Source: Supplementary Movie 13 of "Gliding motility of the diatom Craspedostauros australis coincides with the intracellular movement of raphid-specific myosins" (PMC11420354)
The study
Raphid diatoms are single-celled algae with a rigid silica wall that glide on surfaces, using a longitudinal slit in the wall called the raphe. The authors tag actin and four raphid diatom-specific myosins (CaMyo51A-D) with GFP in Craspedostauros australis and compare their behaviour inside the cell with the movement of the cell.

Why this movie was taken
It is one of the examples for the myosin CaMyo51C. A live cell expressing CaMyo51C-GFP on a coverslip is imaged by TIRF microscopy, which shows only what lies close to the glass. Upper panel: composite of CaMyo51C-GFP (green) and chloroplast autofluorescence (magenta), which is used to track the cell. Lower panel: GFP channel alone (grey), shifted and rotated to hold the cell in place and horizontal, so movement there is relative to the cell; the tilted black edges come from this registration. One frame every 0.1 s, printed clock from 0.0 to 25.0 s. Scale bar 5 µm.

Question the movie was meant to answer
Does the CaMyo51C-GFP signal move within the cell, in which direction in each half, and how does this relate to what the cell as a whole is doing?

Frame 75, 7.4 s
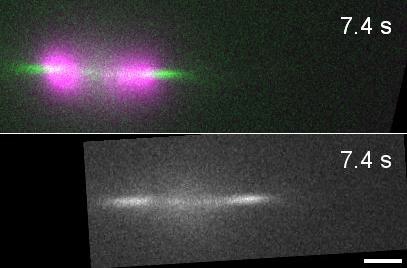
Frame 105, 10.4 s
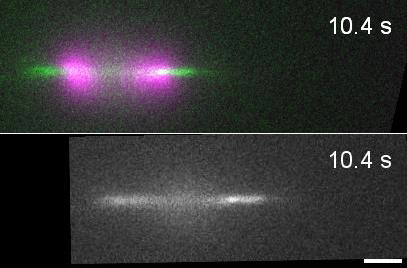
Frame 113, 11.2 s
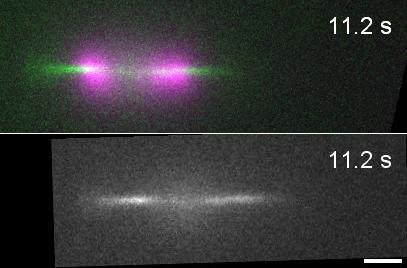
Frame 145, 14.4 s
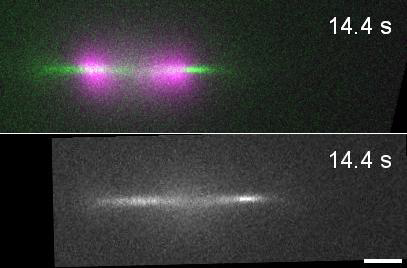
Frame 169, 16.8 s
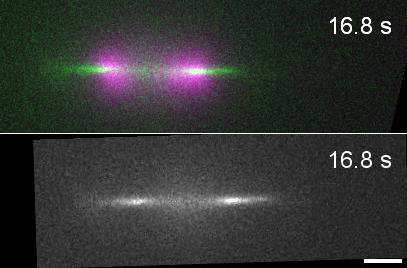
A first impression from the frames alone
CaMyo51C condenses into a compact patch before the cell breaks away, then disperses as it surges. Seen: a compact patch builds at 8.5-9.2 s while the cell creeps, and becomes a longer, dimmer streak at 10.7-11.2 s as the cell lurches. The sharpest patch of the movie builds at 14.2-15.7 s during a stall, then shifts inward and spreads once the cell moves off at 16.4-17.1 s. Weaker examples are the patch at 0.7-0.8 s that dims in the surge at 1.3 s, and the patches in both halves at 23.5 s that dim with the surge by 24.2 s. Inference: motors may pile up, or be held, where strands resist, then scatter when the resistance yields (load and release). Patch turning at about 14.7 s, before the cell moves off, suggests the patch is not only a result of gliding. Known: some myosins bind actin longer under load; this is not shown for CaMyo51C.

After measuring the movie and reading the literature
Motor patch stays put while diatom glides past
In one gliding diatom, two of six bright patches of a tagged motor protein stayed almost still over the glass while the cell slid past them. Patches did not reliably form before the cell sped up.

Gliding diatoms are thought to move because myosins inside the wall pull on strands stuck to the glass. A motor bearing load should stay nearly still over the glass while the cell moves past. The first reader saw CaMyo51C gather before the cell broke away and scatter afterwards, and proposed load and release.

That rule fails. Of 8 sharpness peaks followed in this movie, 2 preceded a speed gain above 0.5 µm/s within a second. Sharpness does not predict speed gain in either half, or in three other myosin movies, one of them a start from rest. The 0.7 s example occurs at 4-5 µm/s and another patch peaks in fast gliding.

The main patch is real. At 15-16 s in the right half the brightest 1.4 µm holds 0.230 of the branch signal, against 0.180 in a quiet stretch with a frame sd of 0.0075. The 8.5-9.3 s patch is weaker (0.195). Frame faults, lighting and registration do not explain them; clipping hides the true peak.

The sequence differs from the first description. The cell slips back about 1 µm as the signal moves outward; both turn at 14.6-14.8 s, and fast gliding follows about 1 s later. The patch stays compact for nearly a second of gliding. Its inward shift is largely the cell passing it: 3.4 µm for the cell, 0.7 µm for the patch over the glass. The earlier patch behaves likewise. Actin in a gliding cell shows almost no such movement.

So 2 of 6 events with a moving cell are nearly fixed to the glass. The other 4 travel with the cell, as do most peaks elsewhere: 1 of 12 fixed in the other CaMyo51C movie, 1 of 12 for CaMyo51D, 0 of 5 for CaMyo51B.

Anchoring by strands is inferred, not seen. The equal rival is height: TIRF signal varies with distance to the glass, actin totals change two-fold or more, and the sharpest frames share one cell position. Against it, actin sharpness barely changes and the patch crosses about 3 µm of cell. An inert membrane marker or interference imaging would decide; neither exists here.

Fig. 6a shows the patch without comment; the text stresses opposing forces and compliance. Smooth-gliding CaMyo51C runs at 2.7 times cell speed; this patch runs at 0.7-1.0 times. Nearest known: Chlamydomonas cells gliding towards paused, tethered transport trains.

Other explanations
1. Varying distance to the glass in TIRF (about 40%, level with the best reading). For: the paper says distance varies with wall shape and EPS thickness; actin branch totals change 2.0-2.5-fold in a gliding cell; 4 of 6 peaks here stay at a fixed place in the cell; the sharpest frames share one position. Against, for the right-half patches only: actin sharpness hardly changes (cv 0.025-0.043 against 0.087-0.104), and the patch crosses about 3 µm of the cell. Raised contact over one spot on the glass is not excluded.

2. Load and release as a rule (about 5%). For: the 15 s event. Against: 2 of 8 peaks here precede a speed gain above 0.5 µm/s; Movie 5 gives 5 of 12 gains but 4 of 12 comparable losses, Movie 14 gives 0 of 12, Movie 10 gives 1 of 6. In the CaMyo51B start, sharpness is flat before starting and rises only in motion. The patch persists for about 1 s of gliding.

3. Traffic pattern or tug-of-war between halves without load holding (about 12%). For: the authors read this movie as opposing forces; the two halves differ. Against: near substrate-locking for 2-3 s would be coincidence.

4. Registration, saturation or illumination artefact (under 3%).

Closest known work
Nearest, opened: PMC3679542, Chlamydomonas gliding. Surface-tethered IFT trains pause a mean of 0.48 s before gliding starts, can accumulate in one flagellum, and the cell glides towards that cluster. Same idea; differs in motor (dynein), organelle and strong statistics. Left as new: only that a diatom myosin patch can stay nearly fixed to the glass, in 2 of 6 events in one cell.

PMC11420354 (source, opened): same cell and kymograph; inward spots, opposing forces, compliance; patch not described; reports spot speeds always above cell speed.

PMC13056149 (opened): same diatom. IRM shows contact sites switching between raphe branches; stalls and jerks attributed to tug-of-war or strand snapping. No myosin patches in the passages read. Supports anchoring and the contact-height rival alike.

PMC4014417 (not opened; abstract opening only): Myxococcus gliding motors elastically coupled to the substrate.

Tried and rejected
Lead of sharpness over acceleration: nothing significant in either half here or in Movies 5, 10, 14; a weak negative, with about six independent accelerations in this movie. Event-by-event patch tracking: substrate-fixed in 2 of 6 here, 2 of 29 in the other myosin movies; the tracker can stick to or hop between peaks and small peaks are included, so these are rough counts. In Movie 5, coarse texture slope is -0.4 to -0.8, which does not show substrate-fixing as the tracker favours static signal. Left-half texture here does not follow the cell (slope -0.04 to -0.28). Fixed illumination spot: rejected. Chloroplast brightness as tilt measure: saturated; halo ratio shows no step at 15 s. Capping intensity removed the sharpness contrast, so it lies in the brightest pixels. Fine streaks in the left half: low contrast, not used.

